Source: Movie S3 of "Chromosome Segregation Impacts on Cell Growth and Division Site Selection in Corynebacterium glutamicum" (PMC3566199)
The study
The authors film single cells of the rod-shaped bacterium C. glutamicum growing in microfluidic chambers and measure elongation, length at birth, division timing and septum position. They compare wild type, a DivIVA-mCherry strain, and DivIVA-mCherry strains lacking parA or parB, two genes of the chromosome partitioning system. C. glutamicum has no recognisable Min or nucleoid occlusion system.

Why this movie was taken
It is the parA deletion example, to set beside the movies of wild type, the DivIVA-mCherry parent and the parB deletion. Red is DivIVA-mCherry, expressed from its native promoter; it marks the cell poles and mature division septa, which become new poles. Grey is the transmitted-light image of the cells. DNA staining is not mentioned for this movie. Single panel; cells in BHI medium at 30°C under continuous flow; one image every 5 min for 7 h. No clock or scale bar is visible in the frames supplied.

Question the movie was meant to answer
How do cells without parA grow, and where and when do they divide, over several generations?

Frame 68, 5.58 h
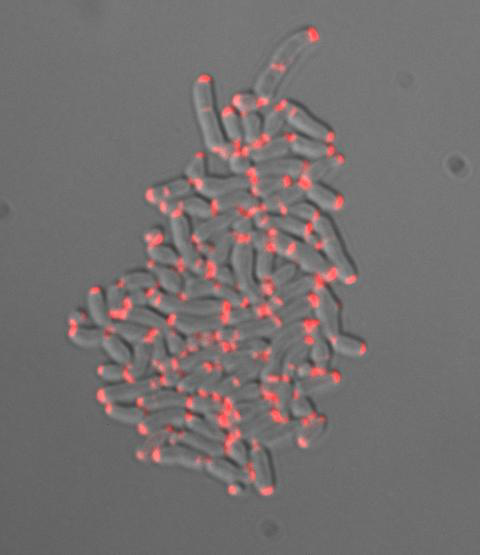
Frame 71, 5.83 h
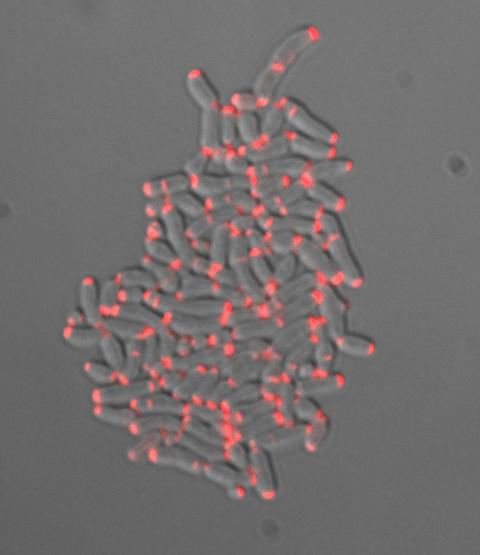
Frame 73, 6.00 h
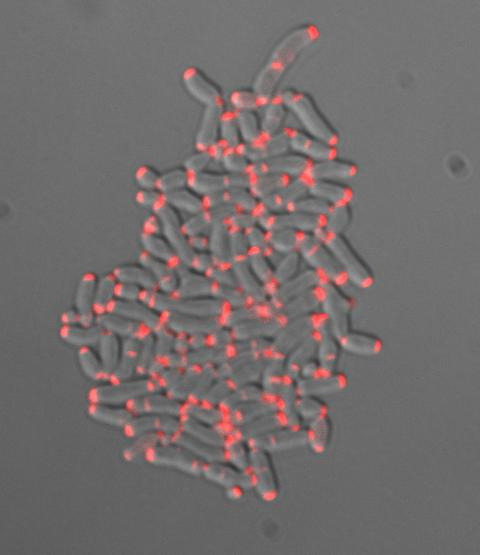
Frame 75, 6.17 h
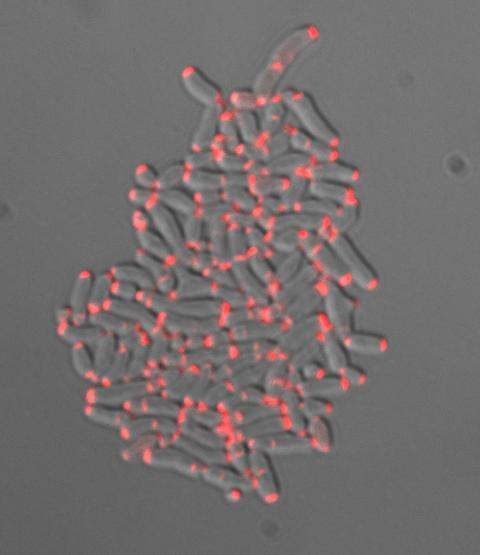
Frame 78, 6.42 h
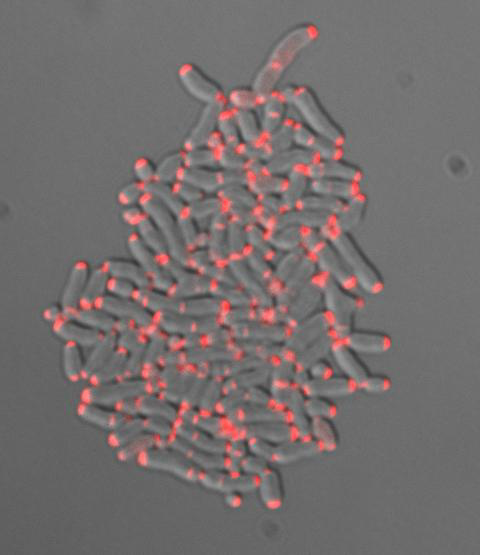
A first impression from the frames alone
DivIVA-mCherry signal spreads through mother and daughter of one near-pole division. Seen: signal rises along the body of the small daughter from about 5.6 h and of the topmost cell from about 5.8 h, while most neighbours keep dark bodies and sharp poles. The topmost cell keeps one bright polar cap. Both cells come from one near-pole division more than an hour earlier. Inference: kin sharing the same late fate suggests inherited damage, for example a septum closing over DNA, or lost membrane potential or turnover. Autofluorescence of dying cells could look the same.

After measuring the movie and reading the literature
Stalled cell and daughter turn red inside
In a colony of bacteria lacking the chromosome-partitioning gene parA, five cells gain red signal along their bodies where it normally sits only at cell ends and septa; two are mother and daughter, and the mother stops lengthening at about the same time, but shared inherited damage is not shown.

No test of cause was possible: the movie has no DNA, viability or membrane-potential marker, and no untagged parA deletion exists for comparison. A whole-colony focus check also crashed. What follows is mainly description.

DivIVA normally coats the poles and septa of C. glutamicum and leaves the body dark. The first reader saw the topmost cell and its small daughter redden late in the movie. The pixels confirm it. Daughter body signal leaves zero at frames 66-67 and reaches 48 display units by frame 85; the mother's body is clearly above zero from frames 72-74 and reaches 25-26. Both isolated neighbours measured stay within two units of zero. The lower-right oval cell is real, and I found two more hazy cells, lower left and central, making five, four measured.

In the mother, the one cell whose length I measured, elongation stopped at about frame 67-68. Faint haze beside its new midcell DivIVA band appears at frames 68-70, so arrest and haze are nearly simultaneous. Afterwards total displayed red rose from 30.7k to 54.6k while the pole fell from 18.1k to 13.8k. Movement from pole to body alone does not account for that on this scale. Several measurements temper the reading. The total was already rising before arrest as the midcell band formed. The lower-left cell faded from 31 to 19, and the lower-right cell levelled off, so continued accumulation holds in two of four. Poles are near saturation and weak signal is clipped.

Inheritance is weakly supported. Three of five hazy cells come from two near-pole divisions, but both products became hazy in only one. The lower-right cell's sister line stayed dark, and two earlier small daughters of the topmost mother showed no haze where I could follow them. Three separate sites began within frames 66-68, which hints at a shared late stress acting on a few cells. I have no base rate for all near-pole cuts.

One faint comparable cell appears late in the parB movie. None is evident in the parent strain, but that movie ends too early.

The source paper describes polar divisions, nonviable DNA-free cells and septa closing over DNA; I found no report of diffuse DivIVA, and Fig S1C stops at 225 min, before onset. In M. smegmatis, losing parA makes polar DivIVA stronger instead. I read this as a real but modest feature of a few stalled or failing cells; failure, autofluorescence and inherited damage remain untested.

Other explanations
(1) Damage shared at the near-pole cut. For: 3 of 5 hazy cells come from 2 near-pole divisions, and the paper counts 9% of parA-deletion septa closing over DNA. Against: both products are hazy in 1 of 2 such divisions; the lower-right cell's sister and her descendants stayed dark; about 1 h passes in the daughter and 1.3-1.6 h in the mother, which lengthened about 25% meanwhile; the mother's 2 earlier small daughters (cuts near f30, f42) showed no haze where I could follow them. Ancestry of 2 of 5 is unresolved and I counted no base rate among all near-pole cuts. About 0.15. (2) Common late stress (light, flow, crowding). For: 3 separate sites start within f66-68. Against: most neighbours, including both controls, are unaffected. About 0.15; can combine with the main reading. (3) Autofluorescence of failing cells: not excluded without an untagged mutant; the late fall in the lower-left cell fits as well as DivIVA does. About 0.15. (4) Focus, exposure or scaling alone: 2 of 2 controls flat and affected cells keep visible outlines, but no colony-wide focus measurement. About 0.05. Unassigned about 0.05.

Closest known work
Opened: PMC3566199 (source): segregation failure, polar division and nonviable daughters in this strain; no diffuse signal found. PMC10714820 (passages): nearest other paper opened; in M. smegmatis deleting parA raises polar mCherry-DivIVA relative to midcell, mainly at the old pole; same protein pair, opposite direction, population average. Search openings only, not opened: PMC4862990 (drug delocalises DivIVa in Streptococcus mutans), PMC3924036 (DivIVA delocalised in B. subtilis SecA mutants), both; PMC10873284 (pyoverdin gathers at poles when Pseudomonas stops growing). Left as new: only the time course of haze in five late cells of one parA-deletion colony, with arrest timed in one.

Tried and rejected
Automatic haze detection was rejected: halos between crowded foci gave many false hits in main and control movies, so there is no colony-wide count of hazy cells. Simple redistribution was tested by summing signal in one cell; the total rose, but saturation makes this provisional. Kin sharing was checked by eye in the lower-right lineage and the mother's earlier daughters and did not hold as a rule. Not done: whole-colony focus and area test (a check crashed), lengths of the other four hazy cells, ancestry of the lower-left and central cells, base rate of haze after near-pole cuts, and examination of S2.

